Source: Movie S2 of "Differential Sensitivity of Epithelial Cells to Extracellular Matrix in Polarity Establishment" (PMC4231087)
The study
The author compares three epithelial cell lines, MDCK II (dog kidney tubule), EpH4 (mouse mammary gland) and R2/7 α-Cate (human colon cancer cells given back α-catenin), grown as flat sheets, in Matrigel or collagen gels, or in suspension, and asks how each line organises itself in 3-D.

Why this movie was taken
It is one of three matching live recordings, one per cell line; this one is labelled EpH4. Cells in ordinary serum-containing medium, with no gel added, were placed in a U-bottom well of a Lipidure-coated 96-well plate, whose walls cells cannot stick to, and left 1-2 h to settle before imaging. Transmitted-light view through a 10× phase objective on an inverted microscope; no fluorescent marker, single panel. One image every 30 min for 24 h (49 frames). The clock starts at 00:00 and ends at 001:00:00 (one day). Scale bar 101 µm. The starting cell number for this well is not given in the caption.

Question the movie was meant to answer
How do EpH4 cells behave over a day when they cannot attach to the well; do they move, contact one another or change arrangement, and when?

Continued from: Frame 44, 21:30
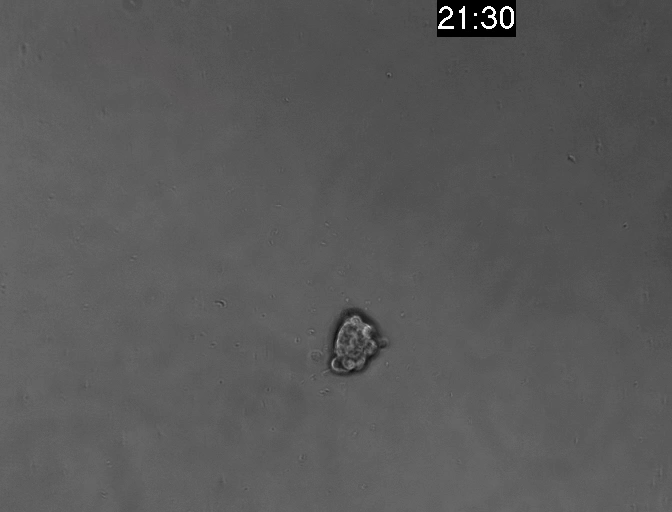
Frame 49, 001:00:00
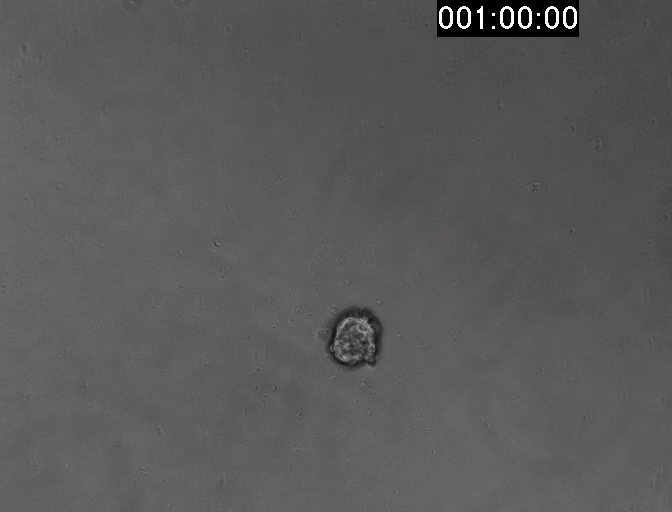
The EpH4 aggregate ends the day as a single compact, nearly round body, because its last large lobe has sunk into the surface. The ring-like lower-left cell flattened by 22:30, was only a low bump from 23:00 and is a slight bulge at 24:00. Widening cadherin contacts would do this, but the lobe has re-emerged once before, and tilting could hide it. The wedge has also become shorter and rounder in two steps, from about 72 to 65 µm long by 22:00 and, after a pause until 23:00, to just under 60 µm by 24:00, when it is about 1.2 times as long as wide.

The surface is still not smooth. The bright rounded cell on the upper right now looks like a small ring within the outline, while small bodies stud the right edge. The faint outer body probably shifted from the right flank to the lower-right corner, so it may be loosely attached debris. The granular body at left never joined.

Over the day, then, passive gathering gave way to adhesion, folding and slow, reversible compaction. No lumen is identifiable, and without markers polarity cannot be judged.

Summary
EpH4 cells denied a surface organised in two steps: gravity brought them together, then cell-cell adhesion reshaped them. From 00:00 to about 02:30, rounded single cells, pairs and trios were carried toward the well's low point, some by 150-190 µm in half an hour, most likely sliding passively since debris was carried inward too. They formed a loose raft with notched, narrow contacts, and further cells, including a pair from above, slid in until about 04:30. By then some contacts had smoothed and the raft had opened into a chain-like network; by 05:30 it had folded into an overlapping cluster. The core compacted from 08:30 to 10:00, and the last free cell groups joined between 11:30 and 12:30. Large appendages then sank in, one by 16:00-17:00 and another only after 22:30, leaving one nearly round, still bumpy aggregate about 50-60 µm across at 24:00. Widening E-cadherin-catenin contacts probably drove this, though neither was labelled. The source of force is open: in α-catenin-restored colon cells, spheroid rounding needs the cadherin-catenin complex but persists when myosin II is inhibited, and actin-based cell movement is proposed (PMC10511042). Compaction was not steady: lobes re-emerged, and the cluster's turning changed direction.

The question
Yes: unattached EpH4 cells move, make contact and rearrange into one compact aggregate within a day. The main gathering is seen between 00:00 and 02:30, folding and clustering by 05:30-06:30, joining of the last groups at 11:30-12:30, and rounding through to 24:00. In the matching recordings, MDCK II and R2/7 α-Cate cells also collect at a low point within the first hours, but MDCK II cells end as a row of separate spheroids, while R2/7 α-Cate cells form one nearly round ball by about 12:00. EpH4 cells therefore share the single-aggregate outcome with R2/7 α-Cate cells but round up later, although the wells held different cell numbers. The movie answers clearly whether and when cells assemble and change arrangement. It answers only partly how they move: early travel looks passive, while later contact broadening and folding suggest active forces, which are not measured. It does not show polarity, a lumen or internal cell order, because the view is unlabelled and cells overlap. One well also cannot show how variable the timing is.

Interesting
First, several rounded cells were replaced by two smaller touching cells (02:00, 03:00, 03:30, 04:30), suggesting that unattached cells entered division, probably after committing while attached. Completion is not shown: in other anchorage-dependent cells, cytokinesis stalls in suspension and the linked daughters can close up into one elongated body (PMC3741384), much as the far-right pair did. I am moderately confident of the divisions, as arrivals could mimic some cases. Histone-GFP imaging with a midbody marker, and an EdU pulse after detachment, would test completion and new S-phase entry.

Second, the far-right joined pair came almost against the core at 09:00, separated, and joined only around 11:30-12:30. Already compacted groups may expose little free cadherin or need longer contact; it may simply not have touched. Confidence is low to moderate. Bringing single cells or compacted pairs against aggregates with micropipettes, with labelled E-cadherin, would test this.

Third, the lower-left lobe sank, bulged again by 21:30, then flattened by 24:00. Competing cortical and adhesive tensions could make incorporation reversible, or the cell may have shifted by its own motility. Confidence is moderate, since tilting contributes. Light-sheet imaging of membrane and myosin, with blebbistatin and separately with an actin inhibitor, would distinguish these.

